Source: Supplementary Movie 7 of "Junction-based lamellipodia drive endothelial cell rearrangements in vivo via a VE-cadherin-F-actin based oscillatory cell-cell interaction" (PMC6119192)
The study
The authors film living, anaesthetised zebrafish embryos at high resolution while blood vessels form, to learn how endothelial cells move and change shape while staying attached to each other, and how junctional proteins and F-actin behave meanwhile.

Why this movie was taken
It compares two junctional proteins directly in the same cells. Embryos carrying VE-cadherin-Venus (green; an adhesion protein) were injected with a plasmid for mCherry-ZO1 (red; a junctional protein), expressed transiently in endothelial cells. No drug or mutation is mentioned. The view is a junction in a segmental artery (SeA) at about 32 h post fertilization, by confocal microscopy; the paper's images are generally maximum projections. The printed clock runs from 00:00 to 20:45, apparently min:s, about 83 s per frame over 16 frames; the description says 1 min per stack. The description gives the scale bar as 1 µm, but the related figure panel gives 10 µm, so scale is uncertain. White arrows in the first frame are not explained.

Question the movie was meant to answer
How are VE-cadherin and ZO1 distributed relative to each other at and around endothelial junctions, and does this change over time?

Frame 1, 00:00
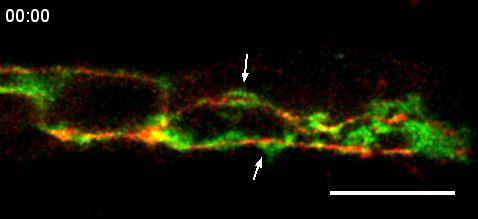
Endothelial cells in this sprouting segmental artery are joined by junctions that outline their shared contacts, and they must rearrange along the vessel without letting go of each other. VE-cadherin spans the membrane and binds VE-cadherin on the neighbouring cell, coupling through catenins to actin. ZO1 is a cytoplasmic scaffold that links junctional membrane proteins to actin. Comparing them asks whether adhesion protein and scaffold always travel together, or whether one extends beyond the established junction as cells move.

At the start, the junctions form elongated, loop-like contours along the vessel axis, as expected where cells border or overlap one another around a narrow tube; the junctional outline is about 5 to 6 µm across if the bar is 10 µm, and a 1 µm bar would make it impossibly thin. ZO1 is largely confined to thin lines, and VE-cadherin overlaps it along many stretches, most strongly where contours converge. VE-cadherin also spreads away from those lines: small patches flank the junction at both arrows, and broad, uneven areas at both ends of the view contain little ZO1. These areas may be thin overlapping protrusions carrying VE-cadherin ahead of a mature junction, but contact seen face-on in the projection or an intracellular pool could look similar. Because ZO1 expression is transient and possibly mosaic, weak ZO1 signal alone does not prove its absence. Whether these patches move or acquire ZO1 needs later frames.

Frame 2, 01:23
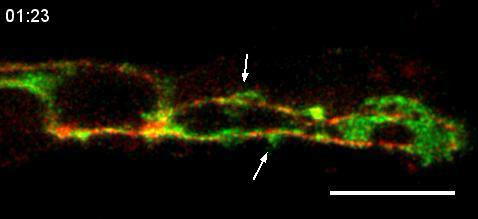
The endothelial cells reshape their VE-cadherin-rich membrane within about a minute, while the ZO1 lines keep their overall layout and shift only modestly. This favours a relatively stable junctional core with a more changeable VE-cadherin domain beside it. At the narrow point between two loops, a curved VE-cadherin stretch gives way to one compact, bright cluster with some ZO1 overlap. Local actomyosin pulling could have gathered the adhesion complexes there, although a tilt or fold of the contact could look similar in projection.

Toward the VE-cadherin-rich end, the broad areas rearrange into an arched band and patches around a VE-cadherin-poor gap, still largely without matching ZO1. ZO1 is visible in lines beside them, so its absence from these areas is less easily blamed on mosaic expression. Both arrowed patches persist beside the junction; the lower one looks smaller and moves with its contour, with no clear ZO1 gain. One interval cannot show whether they are advancing or retracting.

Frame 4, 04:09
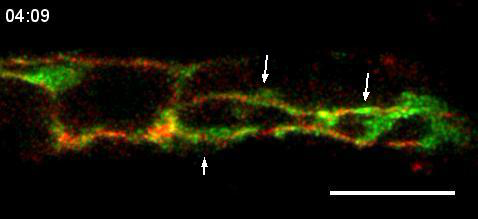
The endothelial cells keep remodelling their VE-cadherin domains from minute to minute around ZO1 lines that bend but stay recognisable. Near the VE-cadherin-rich end, the arch that stood outside the ZO1 line first breaks into clumps and then largely draws in against it, leaving a short, bright VE-cadherin stretch on the junction at the new arrow, with little ZO1 there. The broad patch between the two ZO1 lines narrows into an oblique band linking them. Thin overlapping membrane retracting or being pulled back to the junction, probably by actin, would explain this; turnover of VE-cadherin or a tilting contact could contribute.

Elsewhere, the original lower patch is gone by 02:46, while diffuse VE-cadherin extends from another part of that contour by 04:09, without a matching ZO1 extension. The upper patch persists but weakens. These domains therefore look short-lived and local. The compact cluster behaves differently: it lengthens a little along the contour but stays bright and overlaps ZO1, so adhesion complexes gathered on the junction itself are, so far, more durable than the extensions beside it.

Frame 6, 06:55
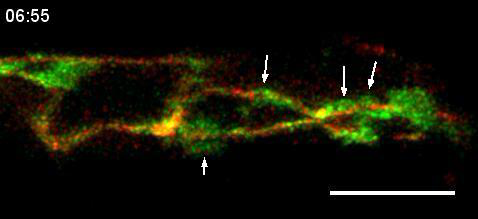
The endothelial cells now push VE-cadherin back out past the junction, at the site where it had drawn in. By 06:55 two small VE-cadherin bulges stand outside the ZO1 line at the paired arrows, one beginning as a slight swelling at 05:32, while ZO1 stays a thin line at their base. Extension after retraction at one site suggests repeated protrusion, probably by branched actin pushing a thin membrane sheet over the neighbour; cultured endothelium makes similar junction-associated lamellipodia, whose overlap with the neighbouring cell appears as VE-cadherin plaques [PMC5738342].

At the lower arrow, VE-cadherin spreads into a diffuse patch on both sides of the ZO1 line, so either both cells protrude there or the contact is seen partly face-on. The oblique band condenses toward the lower contour at 05:32, then spreads along and just beyond it. The upper patch does the opposite, standing off the contour at 05:32 and lying closer by 06:55. These neighbouring sites are therefore not synchronised, favouring local control over whole-vessel movement. At the narrow point the two ZO1 lines close the last gap of about 1 µm and meet by 06:55, so the ZO1-marked contours are also moving.

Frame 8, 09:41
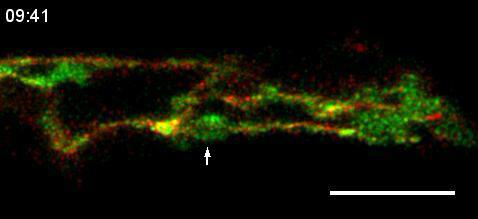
The endothelial cells resolve the two VE-cadherin bulges differently. One contracts into a compact, bright cluster against the ZO1 line by 08:18, then lies along it with strong ZO1 overlap by 09:41, as if VE-cadherin from a retracting protrusion were folded back into the junction, as retracting lamellipodia do in cultured endothelium [PMC5738342]. VE-cadherin leaving the narrow point next to it, which dims meanwhile, may also contribute. Beyond it, a thin VE-cadherin band stands off from the original ZO1 line, and a short stretch near its far end now carries ZO1. This may be a new junction starting at the front of a protrusion while the old one persists, but the ZO1 signal is weak and needs to last.

The two ZO1 lines that met at the narrow point separate, so they were probably neighbouring contours rather than one fused junction. Beyond them, the VE-cadherin strands spread into a broad, grainy sheet with little ZO1, consistent with widening membrane overlap. The lower arrowed patch first spreads outward, then becomes compact and brighter on its inner side, again without matching ZO1. The contact crossing the vessel beside that patch has meanwhile become oblique: its two ends are now roughly 5 µm apart along the vessel, against under 1 µm at the start, which suggests that a cell boundary is lengthening as cells shift, unless the vessel is turning.

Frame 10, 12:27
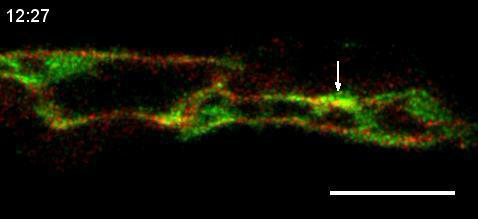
The endothelial cells clear VE-cadherin from the middle of the broad sheet and leave it along the edges. At 11:04 the sheet is still patchy; by 12:27 it is a loop around a VE-cadherin-poor gap, with ZO1 along much of its border, most clearly the lower side. Overlapping membrane thinning or withdrawing while junctions consolidate at its margins would explain this, though a tilting contact could contribute. The outer band and the original ZO1 line can no longer be told apart here, so whether a new junction replaced the old one remains open.

At the arrow, VE-cadherin brightens between 11:04 and 12:27 with strong ZO1 overlap and a small ZO1-poor fringe outside, so junctional accumulation and a possible new protrusion adjoin.

The lower patch splits into an inner patch and an outer VE-cadherin strand with little ZO1. Beside it, the middle contour is drawn up to a sharp apex on the oblique contact, as if pulled there. The upper patch arrowed at the start lies compact on its contour at 11:04, then spreads flat along it by 12:27. The separate broad patch in the wedge between two contours at the opposite end from the sheet, present since 00:00, rounds up and then spreads toward the upper contour, still without matching ZO1, so persistence alone does not ensure ZO1 recruitment.

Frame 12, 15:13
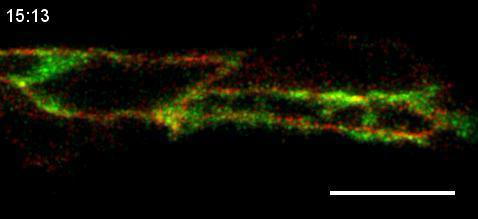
The endothelial cells draw several VE-cadherin extensions back to the junction while starting or keeping others. At the arrowed site, the ZO1-poor outer fringe shrinks by 13:50 and VE-cadherin lengthens along the contour with strong ZO1 overlap, still present at 15:13. This fits a small protrusion folding into the junction, although accumulation from elsewhere is possible.

The oblique VE-cadherin band beside it breaks by 13:50, leaving an isolated patch between the contours at 15:13. Along the lower contour, VE-cadherin is first diffuse around ZO1, then forms a band about 0.25 µm outside a sharper ZO1 line, the clearest side-by-side separation here. A renewed protrusion would explain it, as could a tilting contact.

Where the oblique contact meets the lower contour, the long-standing cluster of both proteins remains, and the split lower patch next to it fades into diffuse VE-cadherin along the contour. The apex on the oblique contact relaxes and that contact straightens, perhaps under actomyosin tension. At the other end of the same wide loop, a steep contact and its sharp lower corner flatten into a slope, so the loop's lower side shortens while its upper side stays long; the cell outline is changing shape, or the vessel is turning. The wedge patch there becomes an oblique band, still ZO1-poor.

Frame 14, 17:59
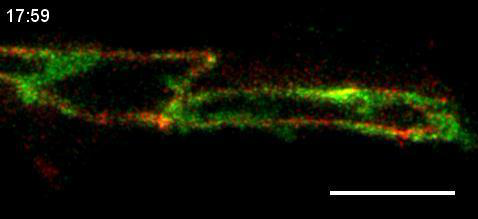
The endothelial cells keep extending VE-cadherin beyond the junction at some sites while compacting it at others. At the far end of the loop, VE-cadherin is diffuse at 16:36 with a separate patch beyond, then forms a broad cap by 17:59, with ZO1 mainly along its inner edge. Spreading membrane overlap would explain this, though more of the vessel may simply have come into view.

On the lower contour, ZO1 itself gathers into a short, bright stretch, then a compact cluster with a small outward spur. The ZO1 line is therefore not static; local actomyosin tension may bunch it. The cluster where the oblique contact meets the lower contour likewise becomes smaller and ZO1-rich as VE-cadherin shifts to its inner side: the ZO1-to-VE-cadherin ratio there about doubles from 15:13, with ZO1 rising while VE-cadherin falls.

New ZO1-poor VE-cadherin bulges appear on the oblique contour by 16:36 and outside the lower contour by 17:59, probably small protrusions. The isolated patch rejoins the upper contour beside the bright VE-cadherin–ZO1 stretch, while the wedge patch at the opposite end from the cap widens into a sheet, still ZO1-poor.

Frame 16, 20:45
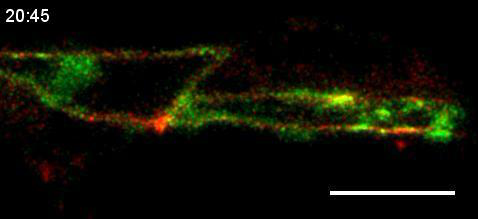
The endothelial cells draw VE-cadherin back to the junction at several sites while keeping ZO1-poor extensions at others. On the lower contour, the VE-cadherin band outside the ZO1 line merges with it by 20:45, and the ZO1 cluster spreads into a straighter, sharper stretch. Its spur is now a separate ZO1 spot outside, perhaps a shed fragment. The far cap contracts into a dense VE-cadherin block, still with little ZO1, and the oblique bulge disappears as that contour straightens, consistent with retraction under tension. At the foot of that contour ZO1 keeps gaining on VE-cadherin.

Inside the loop, VE-cadherin condenses into small spots, either overlap remnants or intracellular material. The bulge outside the lower contour persists faintly, and the wedge patch at the opposite end reaches across both contours, still without ZO1.

Over the movie, ZO1 mainly marks thin junctional lines that bend, meet and bunch but stay traceable, while VE-cadherin also occupies a wider domain that repeatedly extends and withdraws. The clear difference is where the two proteins reach; the ZO1 pattern as a whole did not change more slowly than the VE-cadherin pattern. Protrusive overlap probably explains the wider domain, but without an actin marker it remains an inference, and lasting ZO1 recruitment to form a new junction was not clearly shown.

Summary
Endothelial cells in a segmental artery must rearrange without separating. Here they kept fairly continuous, ZO1-marked junctions while VE-cadherin repeatedly spread beside those junctions and drew back. At 00:00 VE-cadherin flanked thin ZO1 lines and filled ZO1-poor areas at both ends of the view. By 04:09 an outer arch of it had largely drawn in. Two bulges extended by 06:55, and one probably folded into the junction by 09:41, as a broad sheet formed nearby. That sheet opened into a loop by 12:27, a band of VE-cadherin lay about 0.25 µm outside a ZO1 line at 15:13, and the two coincided by 20:45. The ZO1 lines were not fixed either: two of them met at 06:55 and parted by 09:41, and a contact crossing the vessel became oblique. Neighbouring sites were out of step, so control is probably local. Lamellipodium-like protrusion and retraction over the neighbouring cell would explain this, but neither actin nor single-cell outlines are labelled.

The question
The movie answers this partly. The spatial difference is clear: ZO1 is mostly restricted to thin junctional lines, whereas VE-cadherin overlaps those lines and also occupies wider, ZO1-poor domains (00:00, 04:09, 09:41), with the cleanest side-by-side separation at 15:13. The relationship changes over minutes, because VE-cadherin extends at 06:55 and compacts into ZO1-overlapping stretches at 09:41 and 20:45. It is not shown that ZO1 is the slower of the two; overall the two patterns changed at similar rates. Whether ZO1 later appears at the front of an extension, forming a new junction, is unresolved: the weak ZO1 stretch at 09:41 could not be followed past 12:27. In the same study's faster movie of ZO1 with actin (Supplementary Movie 6), a faint second ZO1 line lasts roughly four minutes, so at 83 s per frame such an event would fill only about three frames here and could be missed. Projection, tilted contacts, transient ZO1 expression and a single vessel limit the conclusion.

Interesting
1. The contour crossing between the two sides of the vessel becomes oblique: its upper end advances along the vessel from 00:00 to 15:13, ending about 5 µm ahead of its lower end, which moves only with the overall drift of about 1 µm. By 15:13 the contact at the other end of the same loop also slopes, in the opposite sense, so the loop's lower side shortens. This could be directed contact elongation as cells rearrange. The shift is clear; vessel rotation is an alternative. Tracking junctions in 3D with mosaic cell labels, with and without Arp2/3 inhibition, would test it.

2. A broad, ZO1-poor VE-cadherin patch persists between two contours in every frame of the movie, unlike the short-lived bulges, while changing shape and covering roughly 4 to 11 µm² (taking the bar as 10 µm). It is not the upper patch arrowed at 00:00. It may be stable membrane overlap or an intracellular pool. Persistence is fairly certain, its nature is not. Optical sections with single-cell membrane labels, and photobleaching, would distinguish them.

3. Where the oblique contact meets the lower contour, a cluster rich in both proteins becomes ZO1-dominated, but only late: the ZO1-to-VE-cadherin ratio is about 1.2 at 00:00, 0.8 to 0.9 from 09:41 to 15:13, and 2.5 at 20:45. ZO1 rises there by about 60% in the last five minutes while VE-cadherin falls by over 40%, although both signals decline slightly over the whole field, so bleaching does not explain it. ZO1 may be concentrated at a tension-bearing vertex as VE-cadherin moves into the adjoining contact. Confidence is moderate, as the early cluster is close to saturation and tilt could contribute. Ratio imaging in 3D, plus laser ablation to measure recoil, would test it.

